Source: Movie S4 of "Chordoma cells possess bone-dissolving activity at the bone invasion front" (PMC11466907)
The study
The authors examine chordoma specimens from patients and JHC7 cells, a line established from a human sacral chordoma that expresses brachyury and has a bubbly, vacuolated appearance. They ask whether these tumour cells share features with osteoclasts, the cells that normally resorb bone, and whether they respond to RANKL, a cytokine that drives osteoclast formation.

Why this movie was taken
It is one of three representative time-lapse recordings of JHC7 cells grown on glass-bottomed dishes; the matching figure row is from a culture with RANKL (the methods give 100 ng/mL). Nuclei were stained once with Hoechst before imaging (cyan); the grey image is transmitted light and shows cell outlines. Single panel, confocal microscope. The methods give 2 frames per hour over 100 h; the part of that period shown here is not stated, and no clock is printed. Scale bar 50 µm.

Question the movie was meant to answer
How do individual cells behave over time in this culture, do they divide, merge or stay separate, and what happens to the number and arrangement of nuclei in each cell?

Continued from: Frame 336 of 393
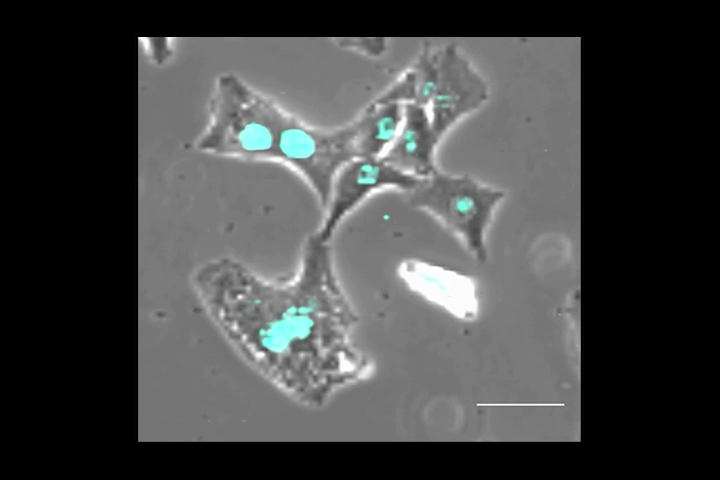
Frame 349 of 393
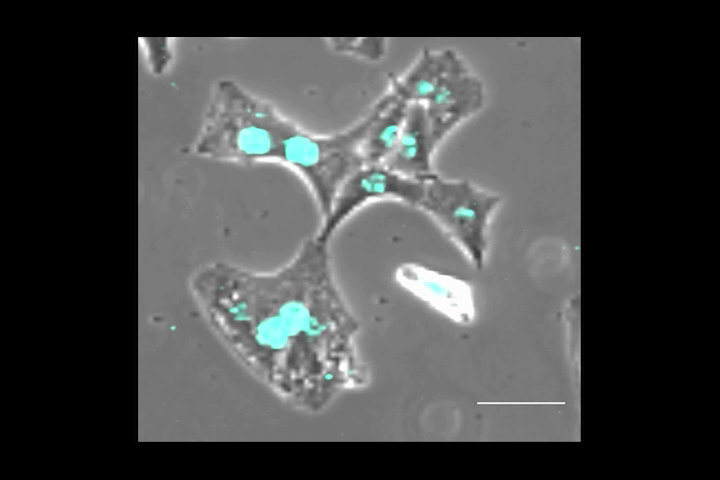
The lower merged cell reorganises its nuclei without dividing, so the irregular Hoechst mass looks like crowded nuclei rather than early mitosis. The mass gradually resolves into two rounded, touching bodies while the cell stays flat. The two fainter daughter nuclei now lie on opposite sides of this pair, with no border around either. That favours four nuclei in shared cytoplasm, probably positioned by microtubules and motors, although a thin overlying cell is still possible. Refractile granules clear from the side near the neck and gather at the far edge, perhaps as vacuoles or other organelles are redistributed.

The newest daughters draw into a tighter contact. The notch between them fills early on, leaving one smooth concave edge, as expected of a junction carrying tension; their cytoplasm still differs in texture and the nuclei stay far apart, so they have probably not fused. The inner daughter's tip still meets the lower cell at a narrow step. The ridge between the second-division daughters dims again, consistent with its earlier fluctuations.

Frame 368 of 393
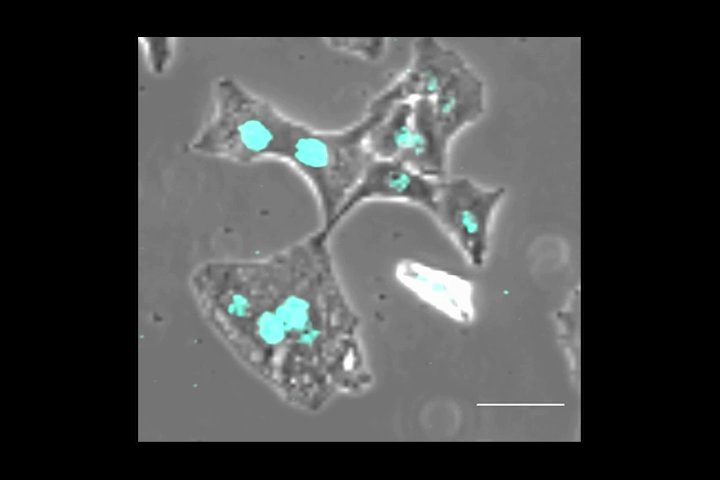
The upper binucleate cell spreads its nuclei further apart without dividing. The gap between them widens gradually, yet no border forms and the cytoplasm between them looks continuous. As in the lower merged cell, shared cytoplasm lets nuclei reposition, probably through microtubule motors and tension as the cell stretches.

The second-division daughters again show that a fading ridge is poor evidence of fusion. It dims early, returns as a sharp line between their nuclei, then partly fades as the nuclei overlap at the end. The uppermost cell keeps its border with them but holds two faint Hoechst bodies with no visible line between, so its earlier division may have left it binucleate.

The inner newest daughter shifts its nucleus away from the neck toward its sister and keeps a bright border against the binucleate cell, further weakening fusion through the neck. The lower cell spreads until its notched upper margin is nearly straight. Its touching pair and two fainter nuclei remain, so the four-nucleus arrangement is holding, though an overlying cell is not excluded.

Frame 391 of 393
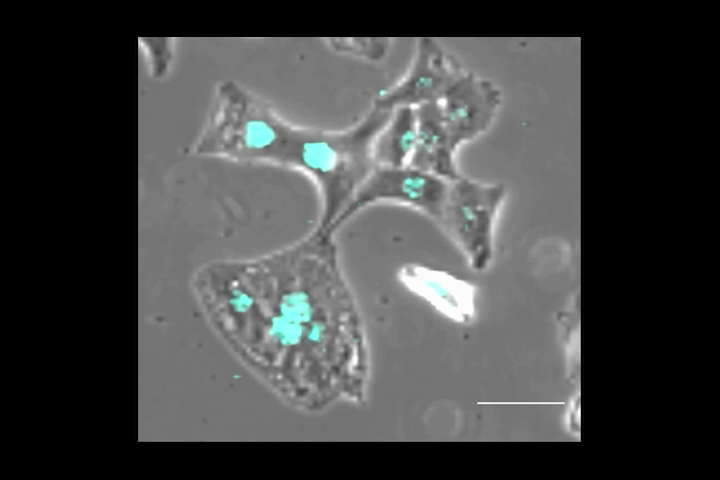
The second-division daughters prove to be two cells: their overlapping nuclei move apart early, and a bright ridge stays between them to the end. Their border with the upper binucleate cell also sharpens late, and a pale line now lies between the newest daughters, fitting junctions between separate cells. The uppermost cell is less clear. A bright streak appears late between its two faint nuclei, then shrinks to a spot, so it could be a partial border or a fold, and my suggestion that it is binucleate is weaker.

The lower cell keeps four Hoechst bodies, with one faint nucleus against the original pair and the other apart. Its ragged outer corner draws in, and its cytoplasm becomes coarse and streaked late, perhaps through vacuolation or flattening. No nucleus divides. The upper binucleate cell holds its nuclei apart without a border.

So the culture ends with mixed outcomes: one merger of neighbours, one rejoining of sisters, two pairs of daughters still separate, and two mitoses whose paired nuclei have no settled boundary between them. Without an untreated comparison here, RANKL's contribution cannot be judged.

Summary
JHC7 cells grip, crawl, round up to divide and re-spread, while their boundaries stay changeable. The file holds 121 distinct images, each shown for three or four frames; if they are consecutive at the stated two per hour, it covers about 60 h. Five cells went through mitosis. Three gave daughters separated by a bright border (frames 24–50, 50–76 and 173–203). Two others, the uppermost cell (151–190) and a cell on the lower binucleate cell (264–303), left two nuclei with no clear border. Two neighbours merged between frames 115 and 128: their border vanished within one image step and their nuclei moved from about 32 to 14 µm apart. Probably a membrane opening widened and microtubule motors moved the nuclei. The first sister pair rejoined between 128 and 151, about 16 h after their furrow if images are consecutive, and stayed binucleate, though their nuclei later drifted to over 30 µm apart. Other borders faded and returned, so thinning borders and bridges usually reflected close adhesion rather than fusion. A third cell seemed to join the lower binucleate cell by 173 but rounded and divided its nucleus alone, so that merger was incomplete or apparent; its two nuclei then lay among the original pair, giving four Hoechst bodies. The solitary refractile cell kept its shape, stayed within about 10 µm and never divided; it was probably arrested or dead.

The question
The movie answers this partly. Individual cells divide, merge or stay separate. Frames 115 to 128 show the best case of neighbours merging, with two nuclei entering one continuous cell, although their history before filming is unknown; frame 203 shows the result. Frames 24 to 50 and 128 to 151 show a second route, in which sisters from an observed mitosis become binucleate; the authors label this fusion, but incomplete cytokinesis could explain it. A possible third route is mitosis with no lasting boundary, in the uppermost cell (frame 190) and perhaps the third cell (frame 303). Frames 203 and 391 show daughters that remain separate. The four-nucleus arrangement (303 to 391) is uncertain because a thin overlying cell is possible. Without membrane labels or an untreated comparison here, neither cytoplasmic sharing nor RANKL's effect is settled. A companion recording (Movie S3), whose treatment is not printed on it, also shows two adjoining cells losing their border and becoming binucleate.

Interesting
1. Sisters may become binucleate by reopening an uncut bridge. The rejoining is fairly certain, but its mechanism is not. RANKL induces incomplete cytokinesis as well as fusion in osteoclasts (PMC4751386), and Hodgkin lymphoma sisters can become binucleate when a persistent thin bridge regresses; in that study some pairs that seemed to fuse later rounded up separately (PMC4416800), as the third cell does here. Hoechst or light damage could also impair cytokinesis. Midbody and membrane reporters would show whether abscission came first, and mixing two differently coloured populations would count fusion between unrelated cells.

2. The two mitoses without a lasting boundary were also the slowest: those cells stayed rounded for six images, against two or three in the other three. A delayed mitosis, for instance from misattached chromosomes, might precede failed cytokinesis. Confidence is low with five divisions, and one of these cells may simply lie over, or even inside, the binucleate cell. Faster imaging of histone and membrane labels in z-stacks would test both ideas.

3. Neither binucleate cell divided after merging, while several other cells did. By frame 336 the upper cell's nuclei each covered about 260–310 µm² of Hoechst signal, against roughly 75–125 µm² in neighbouring single nuclei. They may have copied their DNA without dividing, or may only be flatter or brighter, since the displayed signal is saturated. Confidence is low with two cells. A FUCCI reporter, EdU and calibrated DNA staining would separate these.

